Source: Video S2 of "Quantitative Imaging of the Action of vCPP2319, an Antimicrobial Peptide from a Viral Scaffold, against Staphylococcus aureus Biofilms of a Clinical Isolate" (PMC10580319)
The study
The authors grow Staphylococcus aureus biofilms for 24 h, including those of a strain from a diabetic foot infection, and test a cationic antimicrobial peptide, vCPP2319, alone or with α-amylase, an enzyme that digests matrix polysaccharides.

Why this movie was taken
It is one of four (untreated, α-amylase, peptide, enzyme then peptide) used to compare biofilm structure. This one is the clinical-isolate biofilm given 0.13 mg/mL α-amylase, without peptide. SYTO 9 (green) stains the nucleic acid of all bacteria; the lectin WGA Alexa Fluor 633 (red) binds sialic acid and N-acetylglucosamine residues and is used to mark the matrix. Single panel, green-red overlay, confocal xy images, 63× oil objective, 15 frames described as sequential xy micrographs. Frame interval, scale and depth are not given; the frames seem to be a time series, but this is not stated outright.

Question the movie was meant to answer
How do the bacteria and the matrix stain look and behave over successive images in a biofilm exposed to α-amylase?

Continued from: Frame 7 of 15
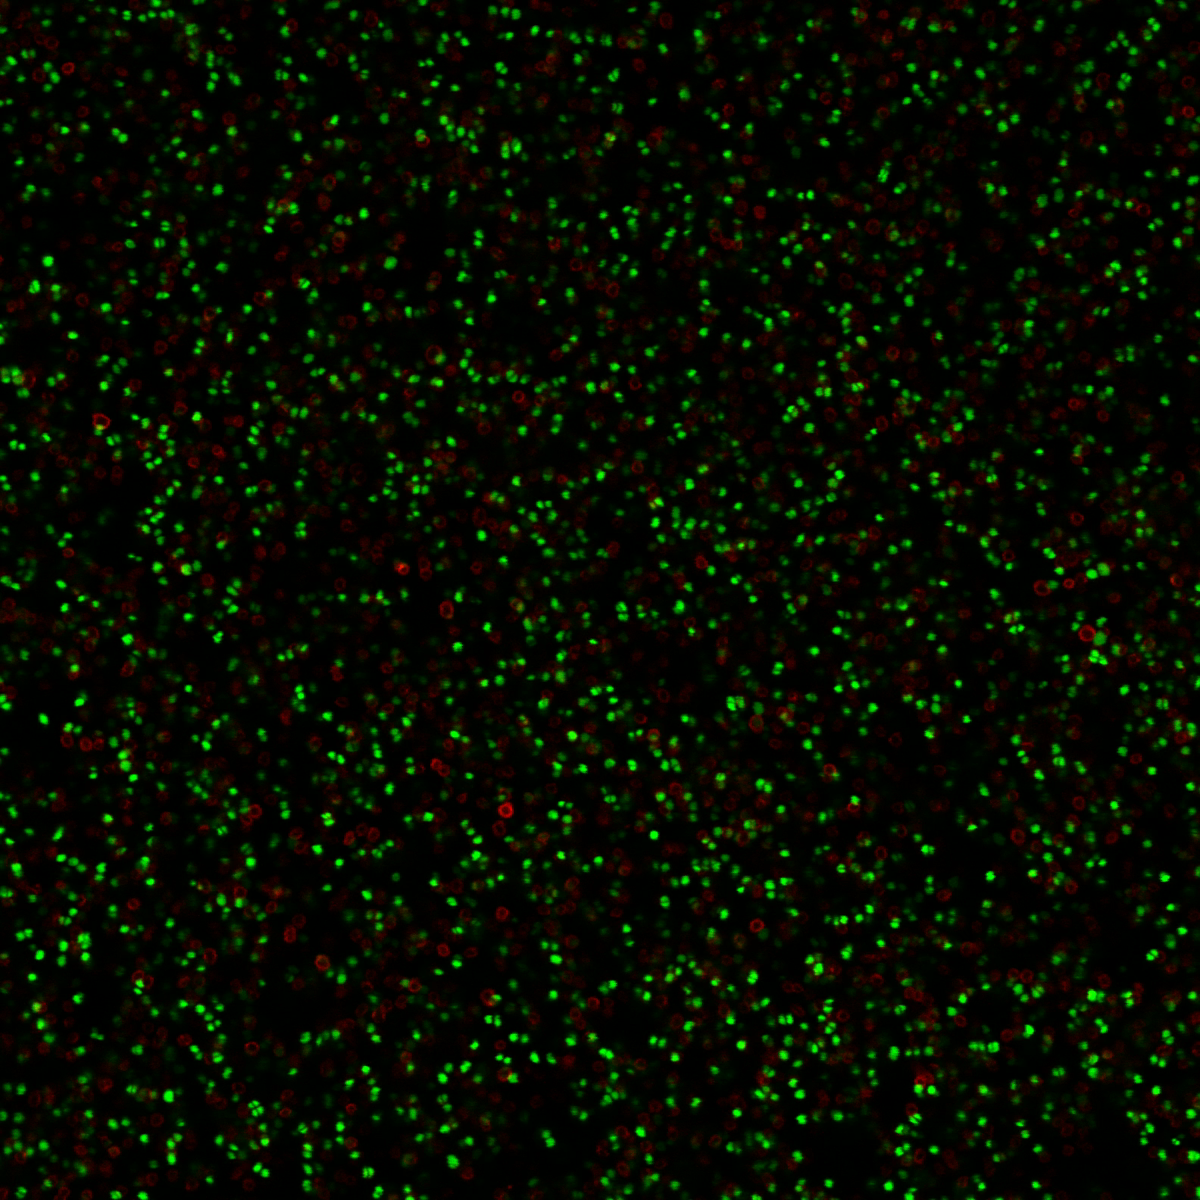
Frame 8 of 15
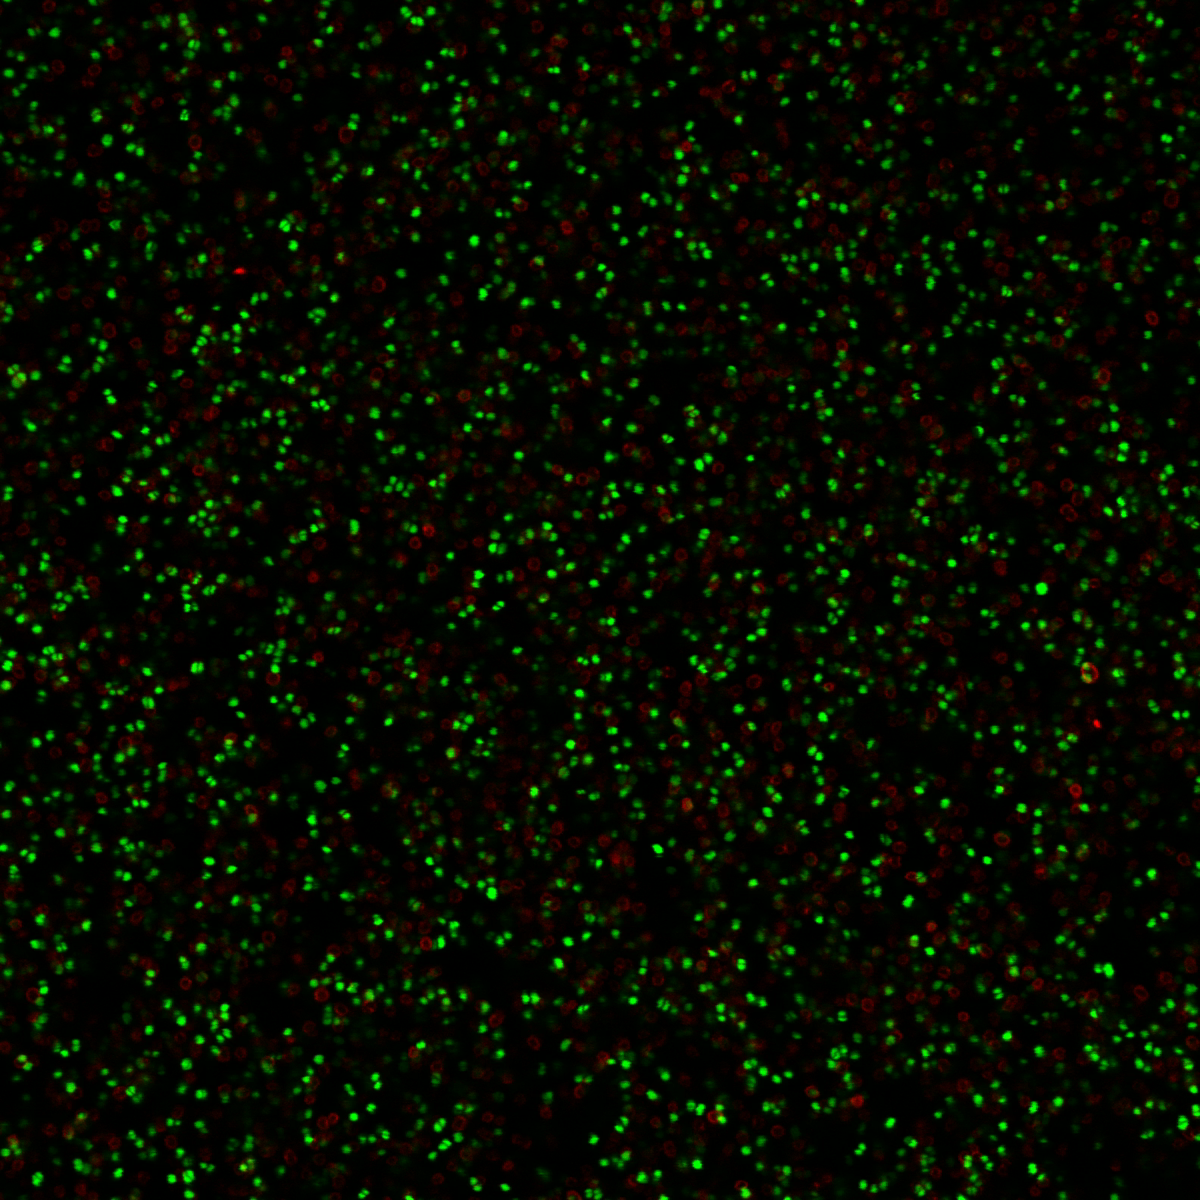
The layer keeps exchanging cocci at about the same density, and α-amylase still produces no visible loss of cells or of WGA signal. The two brightest WGA bodies of the previous frame behave differently. The held remnant has gone soft and dim again, less than a cell width from where it was, with weak SYTO 9 bodies beside it. This second fading at the same site fits a tethered body bobbing through the plane. The very bright free ring has left its place. A ring two to three cell widths away, overlapping SYTO 9 signal, is a possible match but could be a different cell.

Two compact, very WGA-bright specks have appeared far apart, smaller than a coccus and without a hollow centre. They are probably wall fragments, matrix debris or clumped lectin drifting into the plane. Similar solid WGA-bright bodies sit fixed in the untreated biofilm, so their presence is not an enzyme product in itself, although their being loose may be. A small hazy WGA patch elsewhere may be residual matrix or several envelopes lying out of focus.

Many SYTO 9-bright doublets persist, so sister-cell attachment probably still outlasts contact between neighbours.

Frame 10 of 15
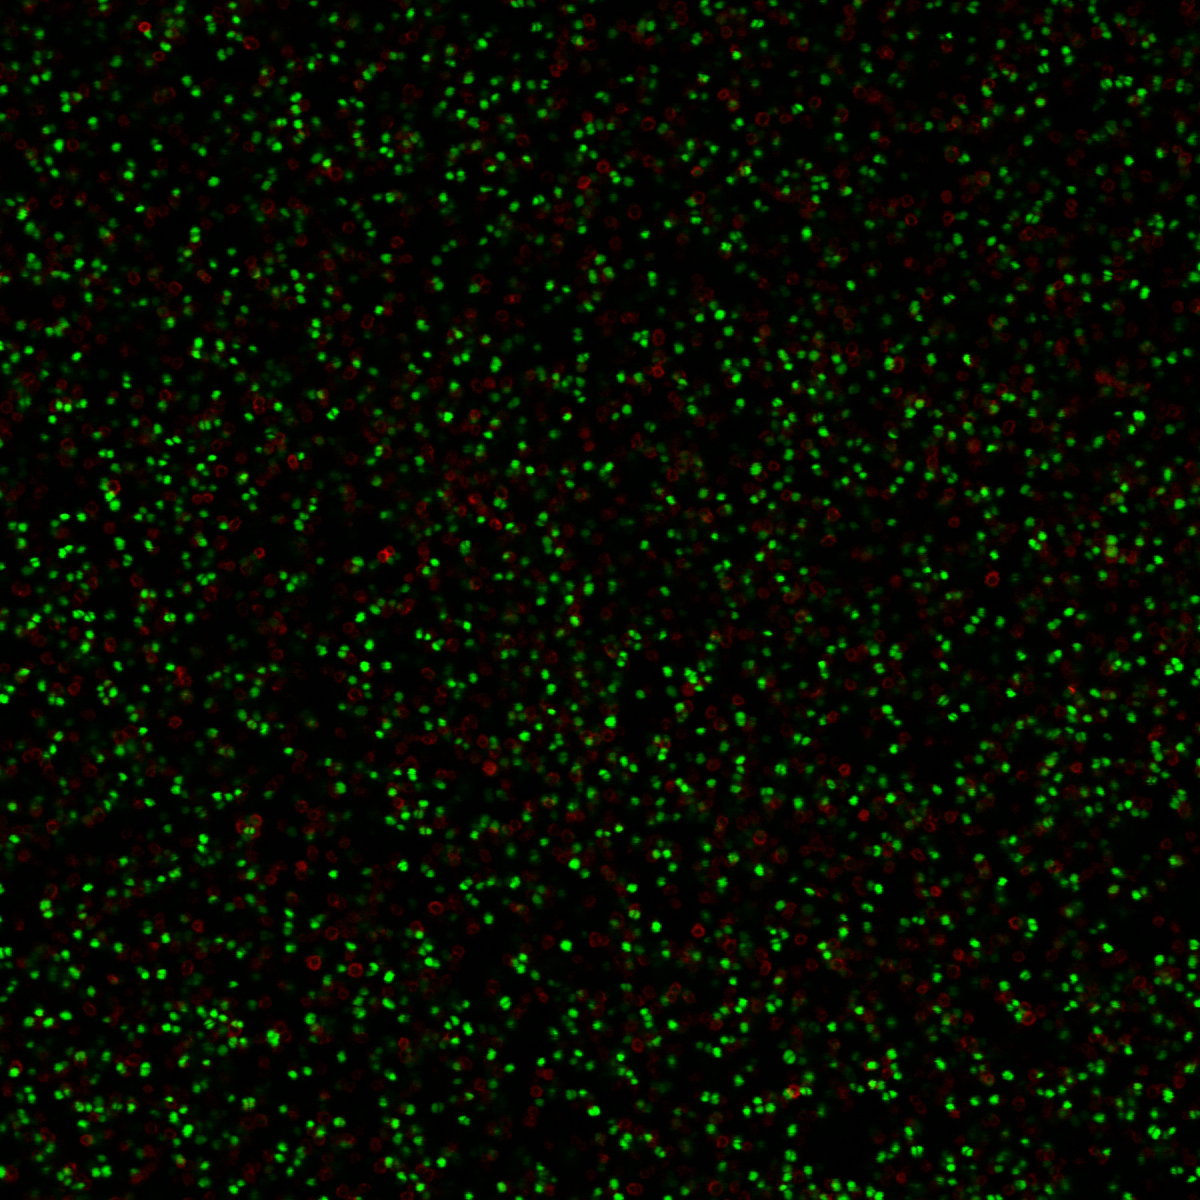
The layer continues to swap cocci at a steady density, and α-amylase causes no visible dispersal or loss of WGA signal. The held remnant is sharp again and shows as two joined WGA rings with weak SYTO 9 bodies against them, about a cell width from its earlier place. A very bright free ring has moved a little over a cell width since the frame before. Of the two compact specks, one is lost and the other may be the small speck now about three cell widths from its earlier place. Free particles therefore wander within the plane as well as leaving it, and there is no build-up of released matrix.

The doublets need a careful reading. SYTO 9 lobes lie about one coccus diameter apart clearly more often than a random scatter would give, and that spacing matches the spacing of whole cocci in the packed untreated biofilm. Many doublets are therefore probably two cocci still touching, as sisters do before they separate. The most closely split lobes fit inside one WGA ring and may be two nucleoids either side of a septum in one dividing coccus. Wall peptidoglycan would hold both kinds together, and α-amylase does not cut it. No doublet has been followed, so how long they stay paired is unknown.

One split SYTO 9 body now sits against a few WGA rings, so small contacts between cells do occur.

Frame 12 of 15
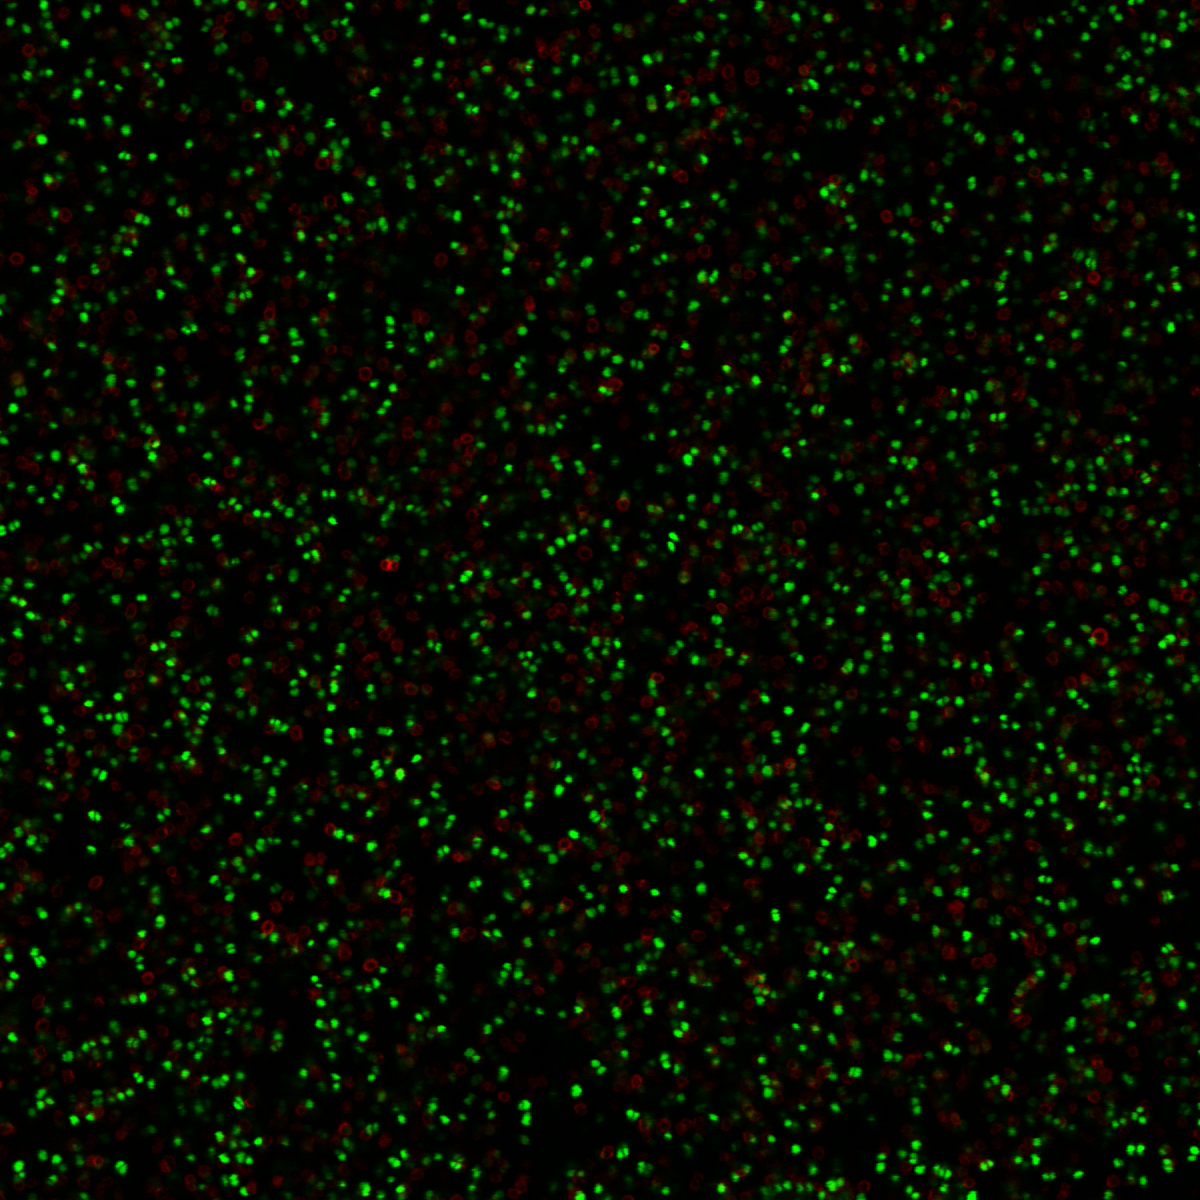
The layer still behaves as a loose suspension at steady density, with cocci swapping through the plane and no visible dispersal or loss of WGA signal under α-amylase. The held WGA-bright body again stays within about a cell width of its place across this interval, while the SYTO 9-bright cells around it are replaced. It occupies the same site as in the first frames and now shows two joined rings, with a weak SYTO 9 body touching them on a side different from earlier views. It jitters and turns without travelling, as a loosely tethered pair would, so it is probably a remnant of joined cells held by the substrate or residual matrix. Because it keeps returning to focus, a steady step through depth is very unlikely, and cell exchange within one plane is the better reading.

The small contact between a split SYTO 9 body and several rings can no longer be recognised intact, so most contacts between unlike cells seem short-lived. Split doublets and some short rows of SYTO 9 lobes remain common, but their relation to division is inferred from shape, since none can be followed.

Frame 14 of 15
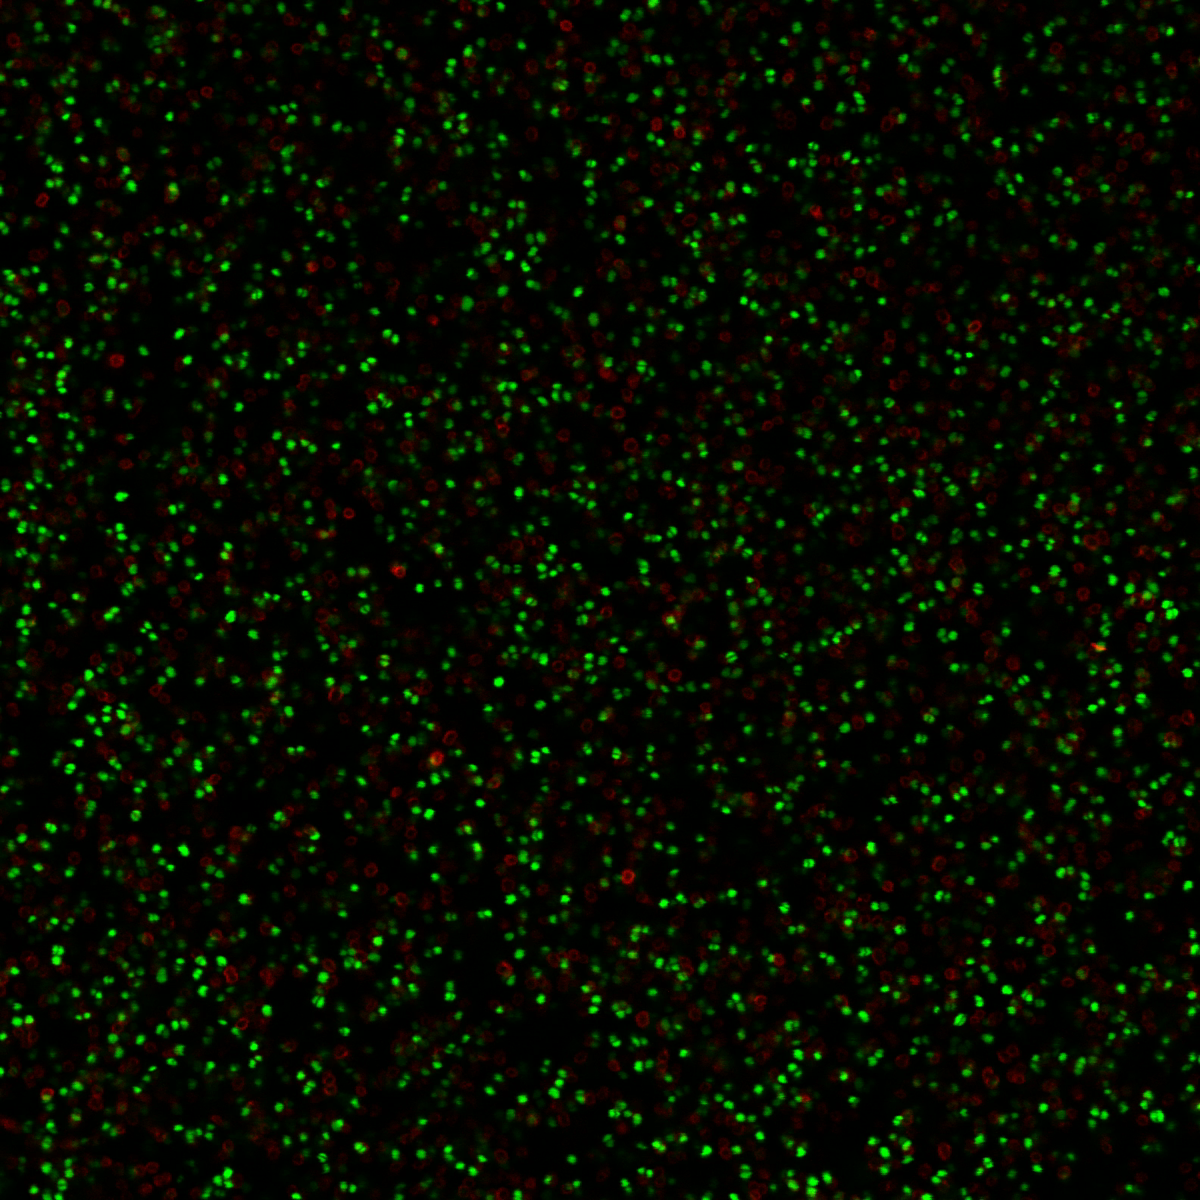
The layer keeps swapping cocci through the plane at about the same density, still with no visible dispersal or loss of WGA signal under α-amylase. The held WGA-bright remnant persists: it has shifted by only about half a cell width over two steps, while the SYTO 9-bright cells around it have been replaced. It has now occupied one site since the first frame, apart from spells out of focus, so this attachment is lasting. No other body has stayed at one site for so long, so lasting attachment is rare in this layer.

A few bodies now carry strong WGA and SYTO 9 signals together, including one ring with SYTO 9 signal against its edge and one small, solid particle without a hollow centre. The ring may be a coccus with a well-exposed wall that keeps its nucleic acid. The particle has a likely predecessor about three cell widths away in the preceding frame, solid, just as WGA-bright and almost without SYTO 9. If they are the same wall or matrix fragment, the SYTO 9 signal was probably gained from a coccus now touching or overlapping it, not from DNA of its own.

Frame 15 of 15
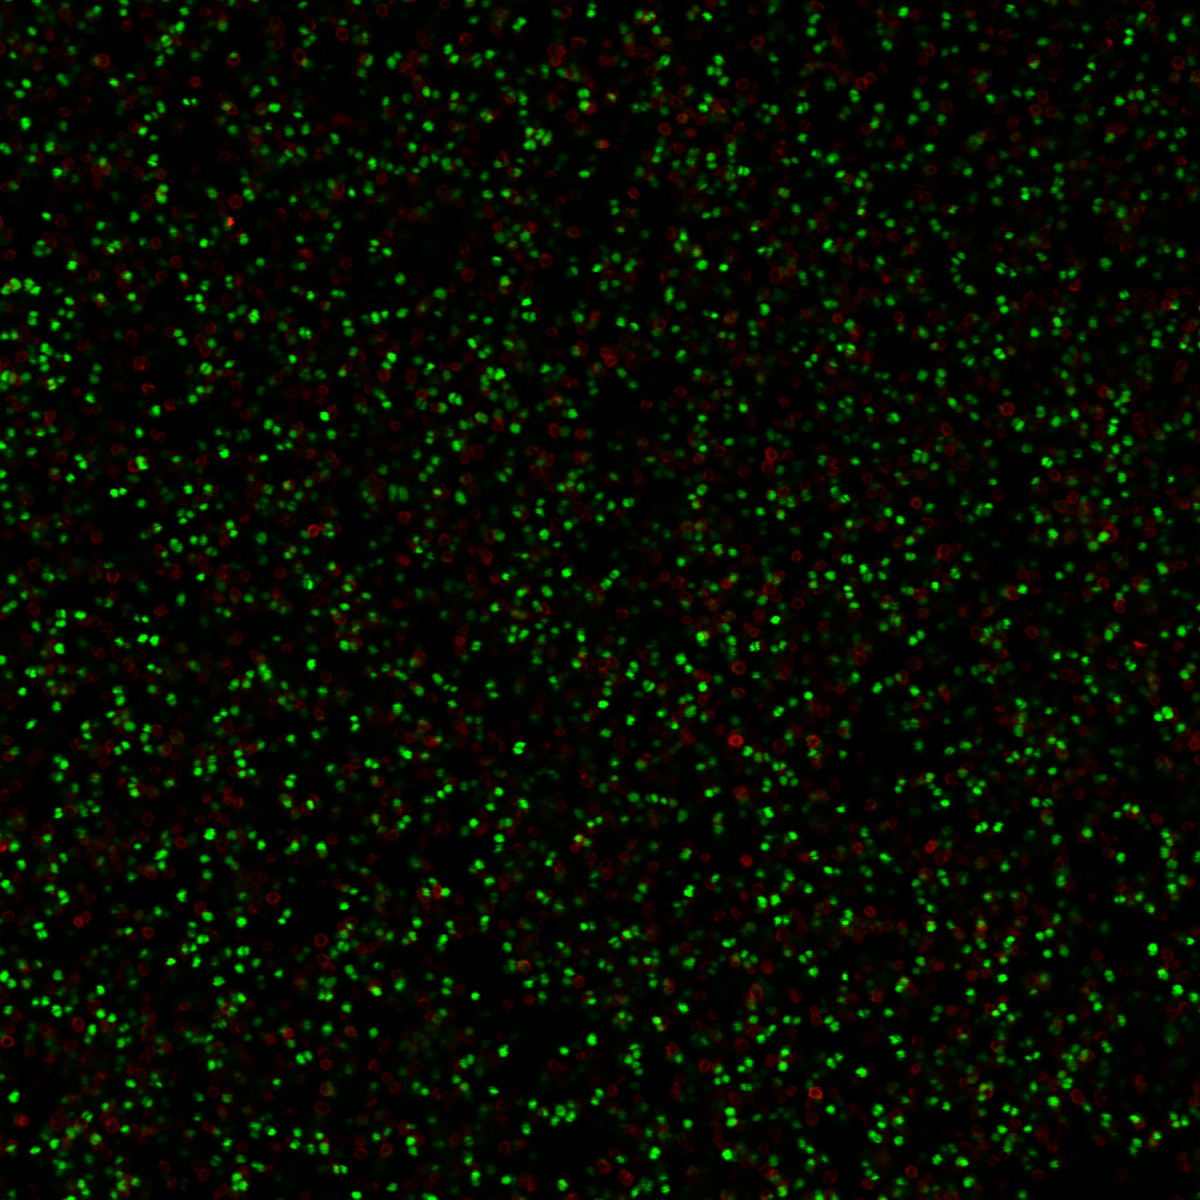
The layer ends as a loose suspension: cocci have swapped through the plane again, and neither SYTO 9 bodies nor WGA rings have thinned out under α-amylase. Their counts are within a few per cent of the first frame, and the SYTO 9 signal is only slightly dimmer, as bleaching would make it. The held remnant shows once more as a soft, dim WGA patch less than a cell width from its last place. It has most likely left focus, as it did twice before, rather than come free, so its tether probably lasts through the whole movie.

The small solid particle that carried both stains may reappear about three cell widths away as an irregular, WGA-bright sliver with little SYTO 9. If it is the same particle, a passing coccus probably supplied the earlier SYTO 9 signal. It could instead have turned, or be a different wall or matrix fragment.

Over the whole movie, cell positions change but the population and its envelope-like lectin staining do not. In the untreated movie the cells are packed and stay in place, so the loosening had already happened before the first frame here. α-Amylase is a plausible cause, but one field per condition does not prove it.

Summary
*S. aureus* cocci cannot swim, so a biofilm normally keeps them in place through surface proteins, PNAG and extracellular DNA. Here most cells are not held that way. From frame 1 to frame 15 (no frame interval is given), the layer is a loose, fairly even scatter of single cocci, doublets and small groups. Its cells swap between frames, probably by Brownian motion, while counts of SYTO 9 bodies and WGA rings stay within several per cent. Strong WGA bodies lie within about three cell widths of one in the frame before about five times more often than chance, and this excess fades over about ten frames, as diffusion would give. WGA keeps outlining separate envelopes, with no connecting web.

One remnant is held throughout. A WGA-bright body, seen in several frames as two joined rings and usually with a weak SYTO 9 body beside it, stays within a little over a cell width of one site in all 15 frames. It turns and bobs, and is only a soft patch in frames 6, 8 and 15. Its return to focus argues strongly against a depth series.

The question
The movie shows how the exposed biofilm looks and behaves: cocci dispersed and exchanging, with steady density and WGA staining and no ongoing dispersal. Slight SYTO 9 dimming is probably bleaching.

The untreated movie supplies the contrast. There, cells are packed and almost motionless, with about three and a half times as many SYTO 9 bodies and nearly six times the mean WGA signal. WGA thus falls more than cell number, in line with the authors' report of reduced matrix staining, if acquisition settings match. The loosening predates frame 1, and α-amylase is a plausible cause. Two cautions remain. Cells also stay in place in the enzyme-then-peptide movie, so mobility is not an invariable result of the enzyme; the peptide may hold cells, or this plane may lie in fluid above an attached layer. In other work, commercial amylase dispersed *S. aureus* biofilms but a recombinant enzyme that digests amylose did not (PMC9964650), so starch cleavage alone may not explain it.

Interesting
1. WGA rings and SYTO 9-bright cells are mostly separate (all frames). The same holds for bright rings in the motionless untreated biofilm, so movement between channel scans is not needed to explain it. Some ringed cocci may be ghosts or have more exposed walls. Confidence is moderate that cells differ, low on why. Add a membrane-impermeant DNA dye to fixed cells.

2. One joined remnant stays tethered while about two thousand neighbours are replaced. It may mark residual matrix or a substrate anchor. Confidence is high that it is held, low on by what. Image at known, fast intervals, then add dispersin B or DNase.

3. SYTO 9 lobes pair at about one coccus diameter more often than chance, although no doublet was followed. Many are probably sister cocci still touching, and the closest may be nucleoids beside a septum. Cell-wall links thus seem to survive when other contacts are lost. Confidence is moderate. Use a fluorescent D-amino acid to label new septa.

